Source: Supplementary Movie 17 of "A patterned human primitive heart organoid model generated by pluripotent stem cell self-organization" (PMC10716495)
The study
The authors grow self-organising heart organoids from human pluripotent stem cells, compare culture media meant to mimic conditions in the womb, and use the organoids to test ondansetron, an anti-nausea drug taken in pregnancy.

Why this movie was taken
It is the untreated control of a four-movie set; the other three show organoids given 1, 10 or 100 µM ondansetron starting on day 9 of culture. It shows one live, representative organoid at day 30, grown in the EMM2/1 medium scheme (low glucose, fatty acids, L-carnitine, T3 hormone and ascorbic acid, with IGF-1 from day 20 to 26). The cell line is not named for this movie; the paper's default is the human iPSC line L1. Single-panel brightfield, 20X objective, no fluorescent marker: thick tissue looks dark because it blocks light. No clock or scale bar is visible, and the frame interval and duration are not stated.

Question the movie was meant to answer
What movement, if any, does an untreated organoid show, where, and with what timing, as a reference for the drug-treated ones?

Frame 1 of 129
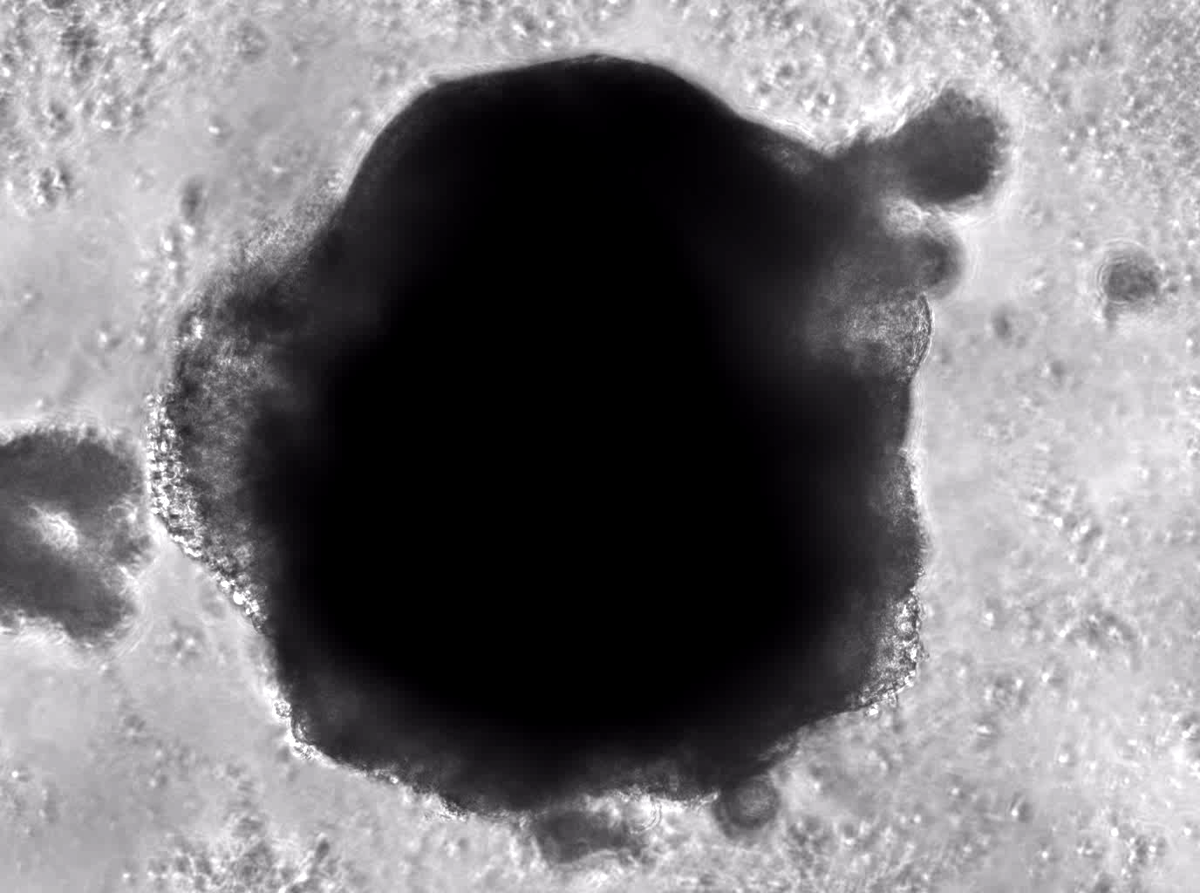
This heart organoid is a self-assembled ball of human pluripotent stem cell derivatives that, in this kind of protocol, is known to contain cardiomyocytes along with epicardial, endocardial, endothelial and stromal cells, often around internal chambers (PMC8390749). In such tissue, pacemaker-like cardiomyocytes depolarise spontaneously, gap junctions pass the action potential to neighbours, and calcium entering through L-type channels triggers further release from the sarcoplasmic reticulum, so that sarcomeres shorten together and pull on the surface. The maturation medium, with its fatty acids, T3 and IGF-1, is meant to push these cells toward oxidative metabolism and stronger contraction. Ondansetron is known to block hERG potassium channels, which slows repolarisation (PMC13730583), but the companion organoids were exposed only from day 9 to day 20. This untreated organoid is therefore mainly a reference for lasting effects on rhythm and movement at day 30, rather than for acute channel block.

Here the tissue is compact and so thick that its core passes no light, which hides any chambers and leaves only the margin to report motion. That margin is uneven: one side is smooth and taut, while the flanks carry translucent, granular tissue and refractile rounded cells, probably loosely attached or dying, and small buds project from one shoulder. Cell types cannot be assigned without markers, and a single frame cannot show whether the organoid is contracted, relaxed or quiescent.

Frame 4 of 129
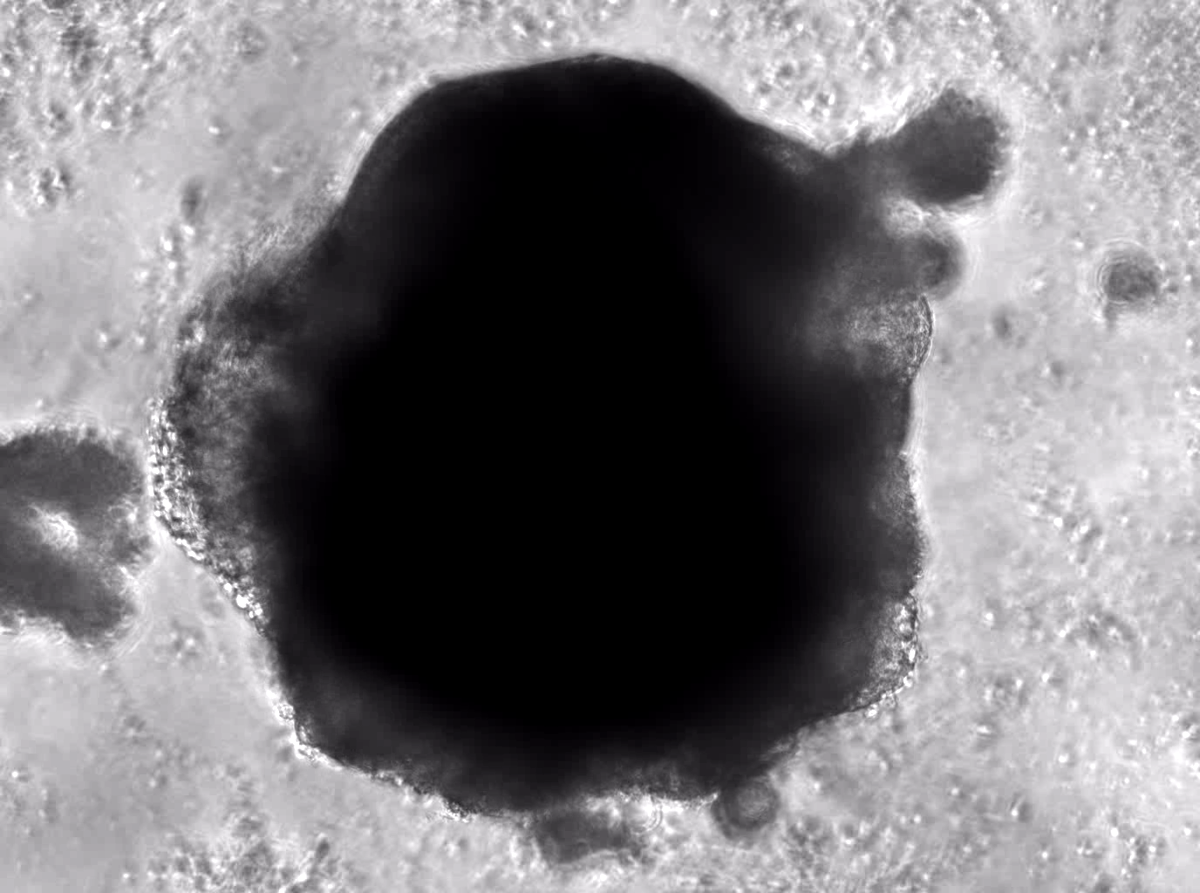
The organoid contracts and is already letting go. Between the second and third frames, the granular tissue and refractile cells on the flank beside the neighbouring fragment slide together along the margin, away from the smooth cap and slightly inward, by about 1% of the organoid's width. By frame 4 roughly half of that displacement has reversed. The opposite flank moves in the same step: its translucent upper part slides away from the cap about two-thirds as far, while the refractile cells low on it are drawn inward and toward the cap. The base, opposite the cap, is pushed slightly outward, and the cap itself dips inward only a little. Since the neighbouring tissue fragment and surrounding debris stay put, the movement belongs to the organoid and is not drift of the dish.

Cardiomyocytes beneath both flanks, or deeper in the opaque core, are probably shortening and towing these surface cells passively, and the outward push at the base fits tissue displaced by shortening elsewhere. Both flanks moving within one frame fits cells activated almost together through gap junctions better than crawling, which is much slower in most tissues. The cap may be stiffer, less muscular or simply moving out of view. The partial return already looks like a beat, which full relaxation would confirm.

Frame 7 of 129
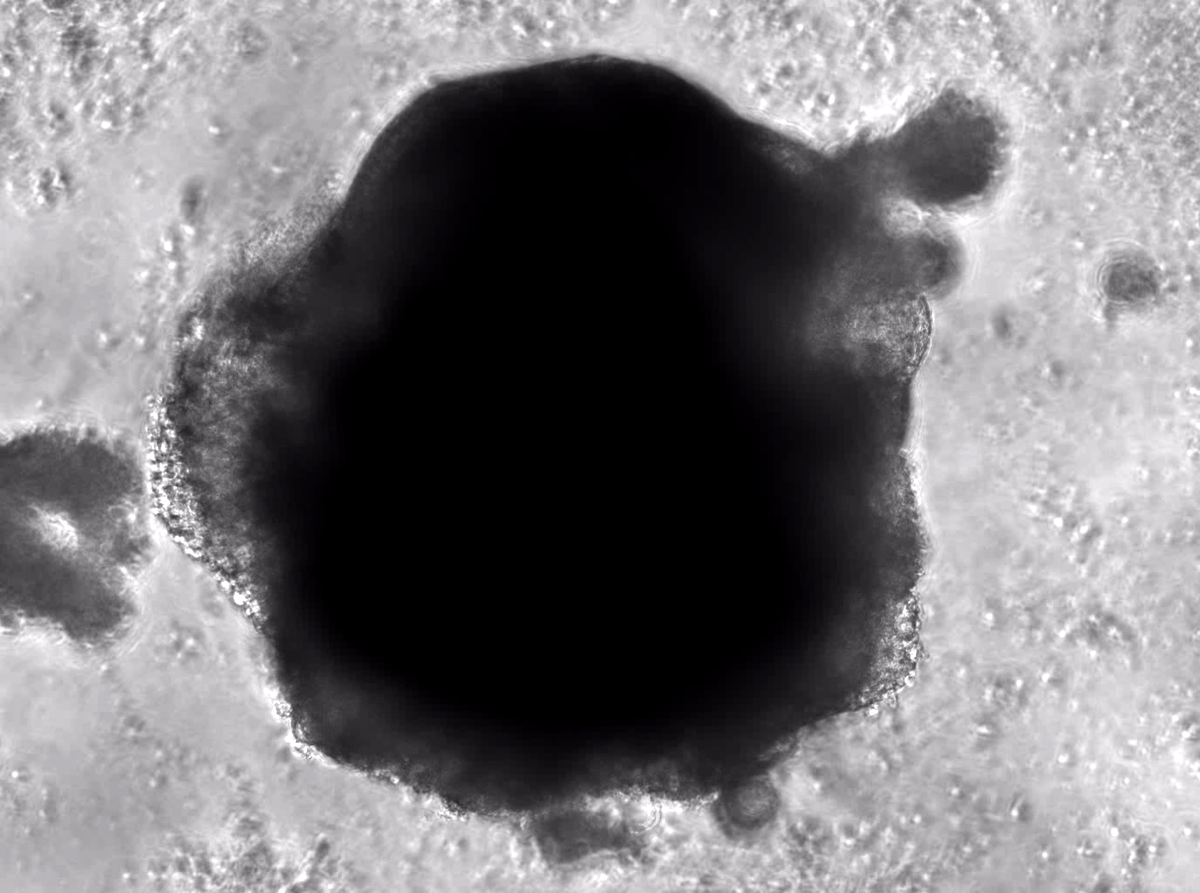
The organoid finishes relaxing, which supports reading the earlier displacement as a beat. The granular tissue and refractile cells on the flank beside the neighbouring fragment, already about halfway back at frame 4, continue outward and along the margin toward the smooth cap. Most of the return is complete by frame 5, with a little more by frame 6, and the flank is nearly still by frame 7. The refractile cells low on the opposite flank also ease outward slightly, so both sides release at about the same time, while the cap and the detached fragment hardly move.

In cardiomyocytes generally, repolarisation closes L-type channels, and SERCA and the sodium-calcium exchanger clear calcium so that cross-bridges detach. Here, stretched tissue is probably recoiling elastically as that force falls, carrying the surface cells passively. hERG current normally helps set when this repolarisation occurs, but motion alone cannot show it. One cycle does not establish a rhythm, and without a frame interval its duration stays unknown.

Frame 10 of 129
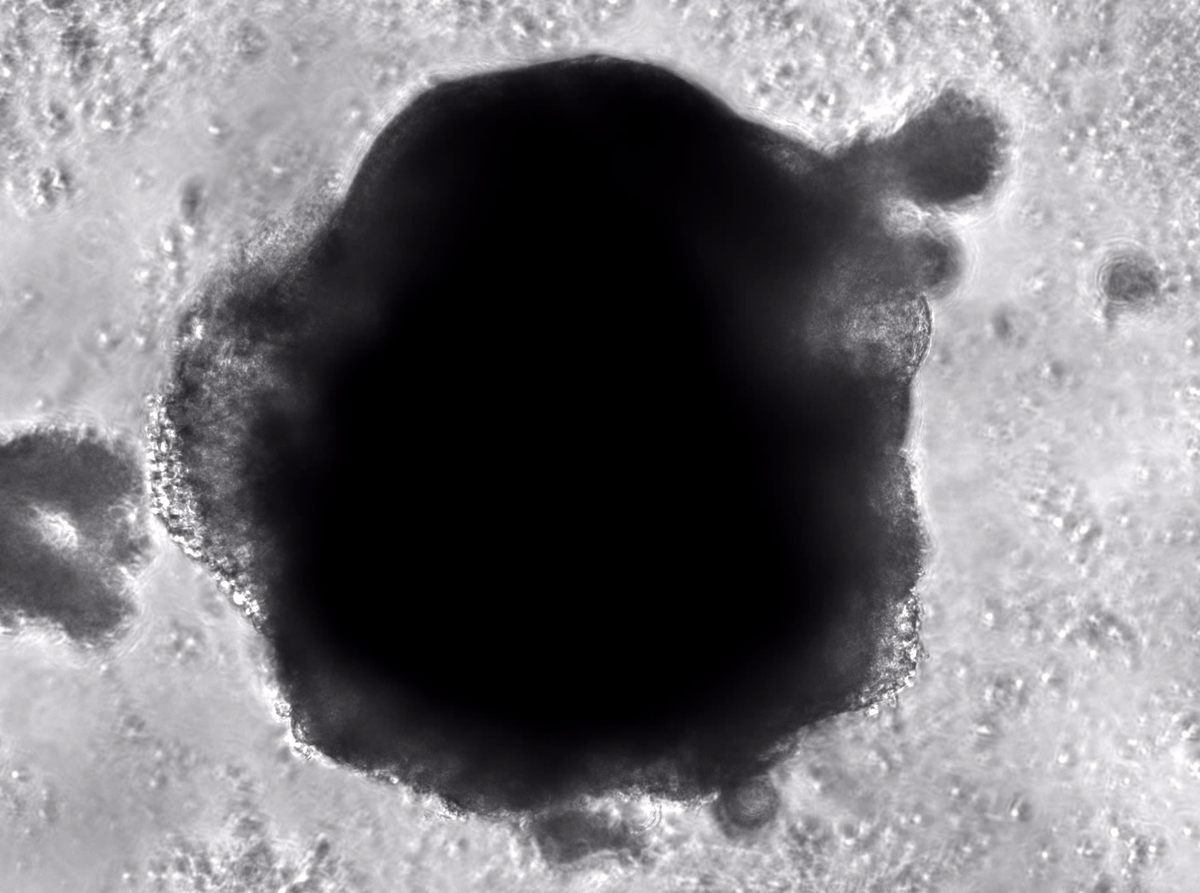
The organoid rests between movements. From frame 7 to frame 10 the granular tissue and refractile cells on the flank beside the neighbouring fragment hold the position they recoiled to, and the opposite flank, cap and buds are equally still. Relaxation was therefore essentially complete by frame 7, and the earlier displacement was a discrete twitch followed by a pause, rather than continuous slow shape change.

This stillness fits diastole, when cytosolic calcium is low, few cross-bridges are attached and passive tissue elasticity sets the shape. In spontaneously beating cardiomyocytes, such a pause is electrically active: funny current and calcium cycling slowly depolarise pacemaker-like cells toward threshold. That is probably happening here, but brightfield cannot show it, and weak contractions inside the opaque core could also go unseen. The next displacement, if it comes, would give the first beat-to-beat interval, in frames only.

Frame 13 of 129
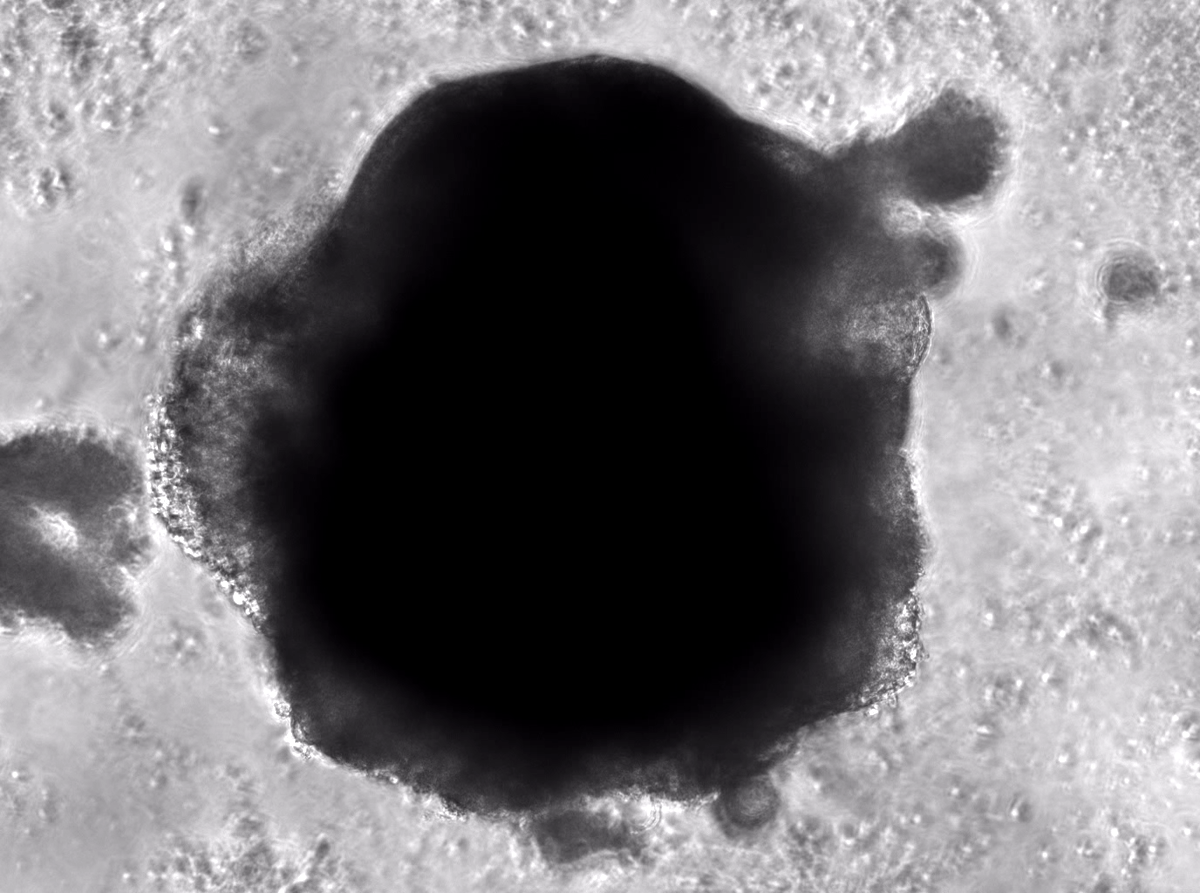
The organoid stays at rest. From frame 10 to frame 13 both granular flanks, the cap and the shoulder with its buds hold their positions, with no creep in either direction. The pause has now lasted about six frames since relaxation finished by frame 7, slightly longer than the twitch itself, which ran from about frame 2 to frame 6.

The lack of slow drift suggests that the flank returned to a stable resting length, with little residual tension still decaying. In a spontaneously beating tissue, the length of such a pause is set largely by how fast the leading pacemaker-like cells depolarise to threshold, so this quiet period probably reflects that build-up rather than failing contraction. Whether the firing is slow or fast cannot be said without a frame interval. A beat too weak or too deep to move the margin remains possible, and the rhythm is still unknown until a second displacement appears.

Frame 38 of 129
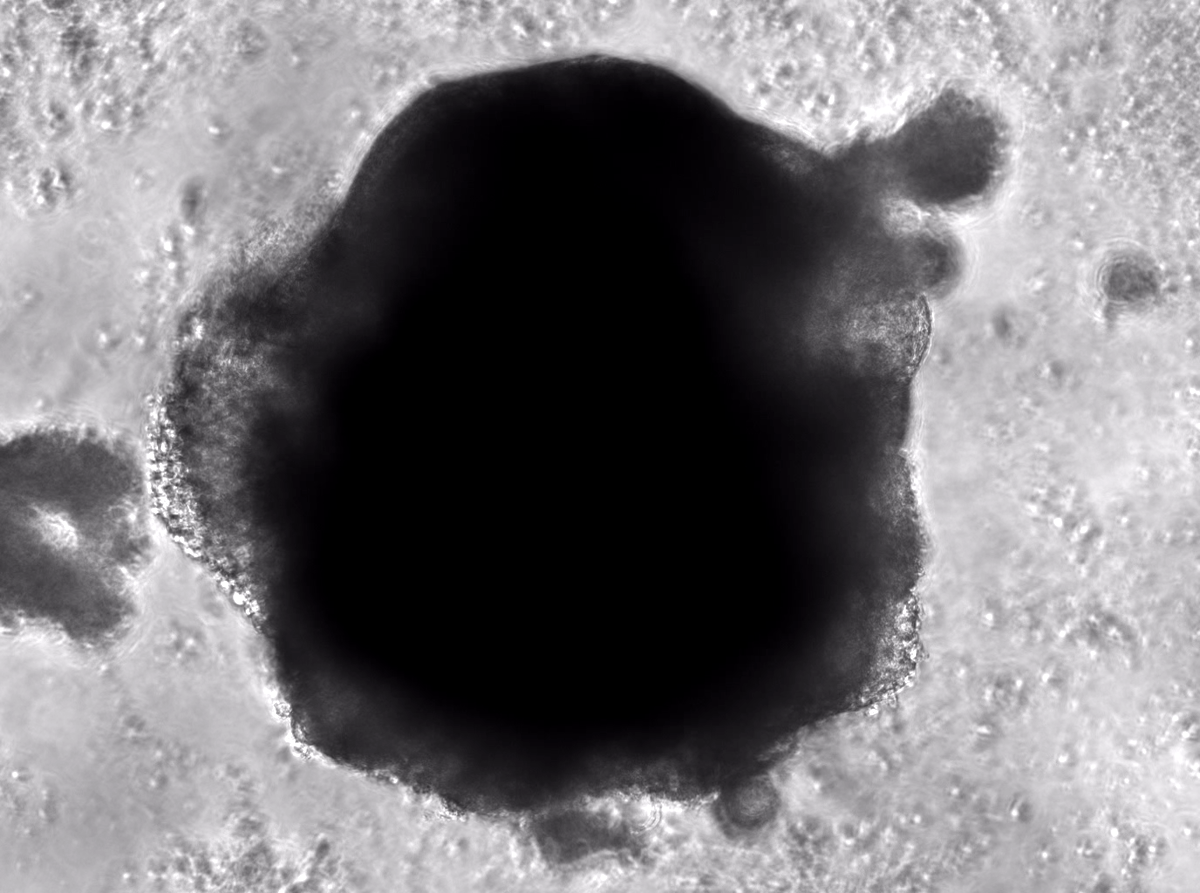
The organoid contracts twice more, so the first twitch was part of a rhythm. At frame 14 the granular flank beside the neighbouring fragment is caught in fast motion, its cells smeared along the margin. It is furthest from the cap at frame 15, about half recoiled at 16 and nearly back by 18, then rests. At frame 26 the same flank starts to blur again. It peaks at frame 27, has recoiled more than halfway by 29, settles by about frame 31, then stays quiet through frame 38. Shortening is thus quicker than relaxation, as in cardiac muscle generally, where calcium release is abrupt but its clearance is slower.

The same patch moving in the same direction suggests a fixed contractile route, probably the same coupled cardiomyocytes pulling on the flank. The opposite flank moves in the same frames, so both sides follow one activation. Displacement peaks at frames 3, 15 and 27 give two successive intervals of 12 frames, which fits spontaneous pacemaking by one leading region, although more beats are needed to judge regularity. At rest, the flank, cap and buds match frame 13, so repeated beating has left no lasting deformation.

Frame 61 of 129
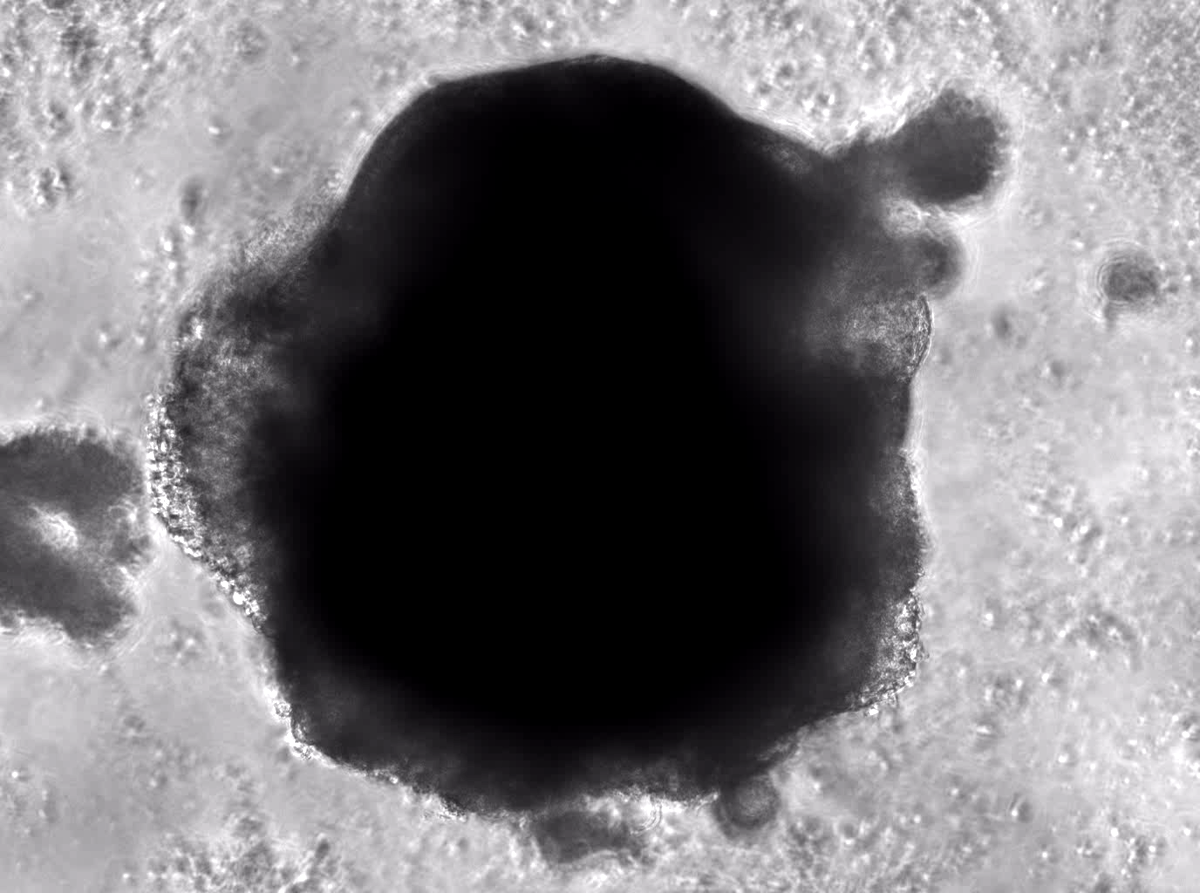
The organoid beats twice more, its coupled cardiomyocytes probably reusing the same contractile route. The granular flank beside the neighbouring fragment jumps from rest at frame 38 to full displacement at frame 39, recoils by about half at frame 40 and is nearly back by 42. It is at rest again at frame 49, starts to move at 50 and by frame 51 has been pulled inward and along the margin, away from the cap. Its upper part begins recoiling by frame 52 while its lower part is still held. The flank is half to two-thirds back at frame 53, mostly back by 54, and then settles gradually and stays quiet through frame 61. Shortening again outpaces relaxation, as expected when calcium clearance and elastic recoil set the slower phase.

Five successive peaks, at frames 3, 15, 27, 39 and 51, are each 12 frames apart, suggesting that one stable pacemaking region drives the organoid. In both beats the cap dips inward by roughly a quarter as much as the flank slides, so the cap takes part and is not simply still.

The resting flank and buds match frame 38, so the tissue shows no lasting contracture or remodelling. This is consistent with full relaxation between beats, although the opaque core could still hide weaker activity.

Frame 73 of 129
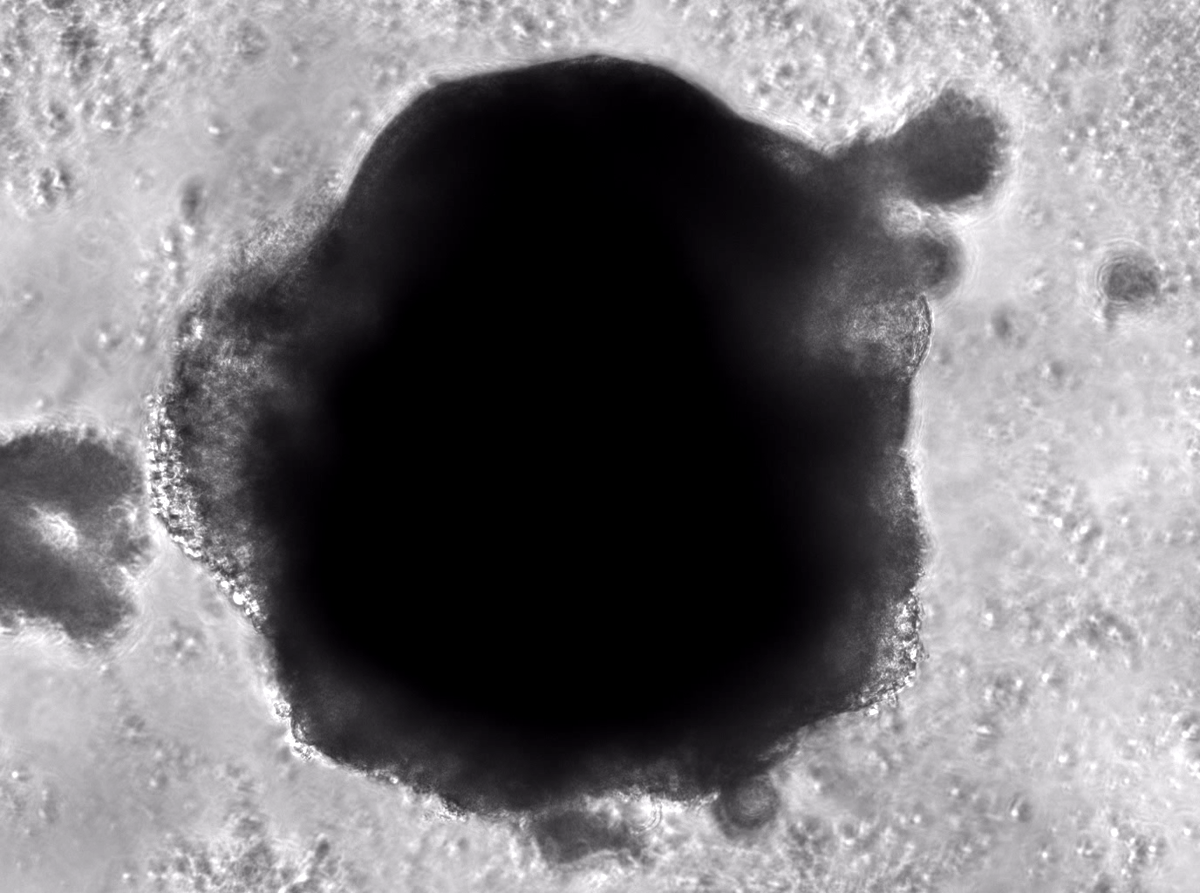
The organoid beats once more, on the schedule of the earlier beats. At frame 62 the granular flank beside the neighbouring fragment is already moving, and by frame 63 it has been pulled along the margin, away from the cap. It has mostly recoiled by frame 65, settles by about frame 67 and rests through frame 73. The coupled cardiomyocytes are probably pulling along the same route as before.

This peak falls 12 frames after the one at frame 51, as every earlier interval did. Six beats without a skipped or early one imply a steady pacemaker, probably one dominant region whose impulse reaches both flanks within about one frame.

The resting flank, cap and buds match frame 61. With full visible relaxation and no sign of fusing or extra twitches, this control serves as a baseline for drug effects on rhythm.

